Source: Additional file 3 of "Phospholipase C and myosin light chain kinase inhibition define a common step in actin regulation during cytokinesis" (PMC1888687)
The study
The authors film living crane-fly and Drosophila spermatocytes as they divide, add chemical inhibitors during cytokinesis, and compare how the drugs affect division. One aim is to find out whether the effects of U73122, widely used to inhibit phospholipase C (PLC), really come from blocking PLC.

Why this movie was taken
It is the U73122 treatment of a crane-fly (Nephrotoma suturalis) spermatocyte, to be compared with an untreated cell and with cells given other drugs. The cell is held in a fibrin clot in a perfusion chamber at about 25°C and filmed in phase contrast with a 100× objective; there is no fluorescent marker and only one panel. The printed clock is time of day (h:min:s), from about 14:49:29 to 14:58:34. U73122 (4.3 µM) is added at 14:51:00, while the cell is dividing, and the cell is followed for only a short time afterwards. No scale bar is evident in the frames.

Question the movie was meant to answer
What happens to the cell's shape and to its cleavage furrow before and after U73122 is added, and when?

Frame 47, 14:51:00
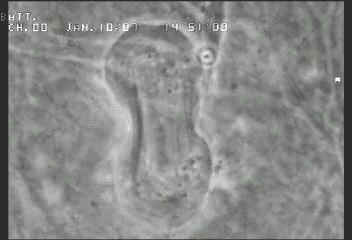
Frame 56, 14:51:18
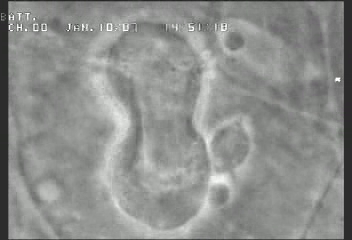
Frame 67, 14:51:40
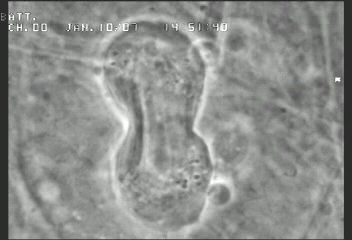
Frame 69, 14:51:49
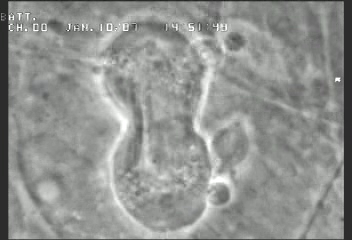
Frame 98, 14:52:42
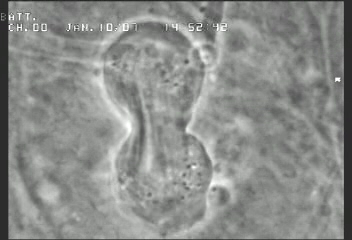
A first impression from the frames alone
U73122 is followed by delayed failure: continued ingression, slowing, a sharp-notched stall, then reversal. Seen: after addition at 14:51:00 the second notch keeps moving in to about 14:52:42. It slows, the waist reaches a little over half its starting width, and it stays nearly still around 14:54:40-14:55:20 with both notches sharp. It then slips outward from about 14:55:24. Inference: the ring is not switched off at once. A depleting input (Ca2+, active myosin light chain kinase, PIP2-dependent anchorage) or slow off-target chemistry would give this lag. An immediate loss of force should open the furrow sooner. The sharp stall suggests that shortening and tension-holding fail at different times. One cell cannot show that the drug, or PLC, is the cause.

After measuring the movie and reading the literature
Drugged furrow keeps closing, stalls, then reopens
In one crane-fly cell given the drug U73122, the pinch dividing the cell kept tightening for about a minute and a half, slowed, sat nearly still for about a minute, and then one side slipped back out; the paper's own graph of this cell already shows the delay and reversal.

A dividing cell closes its waist with a ring of actin and myosin that must be kept supplied. Here one crane-fly spermatocyte receives U73122 part-way through closing. No matched solvent or inactive-analogue movie exists, and nothing molecular was filmed, so cause and mechanism cannot be tested.

The observation holds in this one cell. I tracked both notches against the printed clock. The waist goes from 74.3 px to 39.6 px, then back to 54.7 px. In frames of similar focus it narrows at 9.7 px/min before the drug and about 9 px/min over the first 100 s after; the right notch alone gives more variable rates, so a mild early slowing is possible. The right notch slows from about 96 s, is nearly still until about 264 s, then moves out. Drift in the late part is under 1 px and no refocus coincides with the reversal. Only the right notch is sharp, and only it reopens, by 14.2 px against 0.8 px.

The untreated cell (1 of 1) shows no stall. The NEM cell (1 of 1) arrests without reopening. Furrows reopen in 3 of 3 other PLC-inhibitor movies, with a readable stall first in two. The long closing after addition appears in neither of those two, so it may simply be drug entry at a low dose.

The best explanation is a ring losing its upkeep with a delay, until passive tension wins. The plotted ML-7 cell, which closes for nearly three minutes before reversing, agrees. Fixed cells lacking equatorial actin and phosphorylated myosin agree too, but most have little furrow left, so the loss could follow reopening. The reader's idea that shortening and holding fail separately is possible but not needed: steady decay of one force gives the same curve, and a smooth quartic fits about as well as a plateau. Calcium, myosin phosphorylation, PIP2 anchorage and slow chemistry cannot be told apart.

The result is not new. Figure 2F plots this same cell: diameter keeps falling after the arrow, flattens near five minutes and rises. The text says only 'arrested' and 'regression'. The earlier crane-fly paper, with a longer time course, was not available to me. What the plot cannot show is one-sided reopening, seen in 2 of 2 U73122 cells; but the ET-18 crane-fly cell opens on both flanks and the untreated furrow is also lopsided, so it is only a weak lead.

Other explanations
1. Perfusion and uptake delay explains most of the first 95 s (about 50%; compatible with the best explanation). For: drug given by perfusion (Methods), lipophilic, low dose; no such long closing in S4 or S5. Against: NEM stops a crane-fly furrow almost at once (Fig. 4C; S7), but that is another compound at a far higher dose.
2. Two separable failures, shortening then holding (about 15%). For: near-still periods here (about 60-80 s) and in S5 (about 85 s), and a flat stretch in Fig. 2F Drosophila. Against: one decaying force gives the same curve; a smooth quartic fits as well as the plateau; onset of the still period varies by row; in S4 one flank is already slipping (about 5:30-6:10) while the other stays sharp to about 6:20-6:30.
3. Slow off-target alkylation (about 20%). For: U73122 carries the maleimide group of NEM. Against: NEM arrests without reopening, and non-maleimide ET-18 reopens furrows.
4. Spontaneous failure, handling or solvent (about 10%). Against: S1 completes (1 of 1); Fig. 3D lists DMSO only, 0% failure, n=9 (Drosophila). Not testable here for crane fly.
5. Focus, drift or edit artefact (under 3%): checks argue against it for the reversal.

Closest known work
Nearest, opened: PMC1888687 (source). Same cell, same curve in Fig. 2F. Left over: only exact timing and the one-sided reopening, neither discussed there.
Its refs 9 and 10 report U73122 furrow regression in crane-fly and Drosophila spermatocytes, as cited in the source. Ref. 9 appears to be Saul et al. 2004 (title seen in a reference list). Neither was found in the open collection, so whether they describe the lag or one-sided slip is unknown.
PMC6726632 (opened at matching passages): furrow regression in HeLa cells depleted of PRIP; no acute drug timing in the passages read.
PMC6784142 (opened at one passage): regression in cyk-4 mutants; genetic, no inhibitor timing.
PMC8870657 (opened, keyword search only, no match).
PMC12013513 (abstract only): unilateral ingression in C. elegans, not regression after inhibition.

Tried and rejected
Focus or drift as cause of the reversal: rejected by background registration and frame differences.
A sharp V-shaped turn: worse fit. A strict two-step failure: not required, since the quartic fits as well.
Fully unchanged speed after addition: not established, because right-notch rates before and after differ with the window and focus.
Automatic edge tracking of S1, S5 and S7 jumped between halos in places; those movies were judged from kymographs and the paper's plots. S6 is broken by refocusing.
Fixed-cell figures as evidence for order of events: rejected, since most treated cells shown have little or no furrow left.
Searches for the lag or one-sided regression found no direct description.

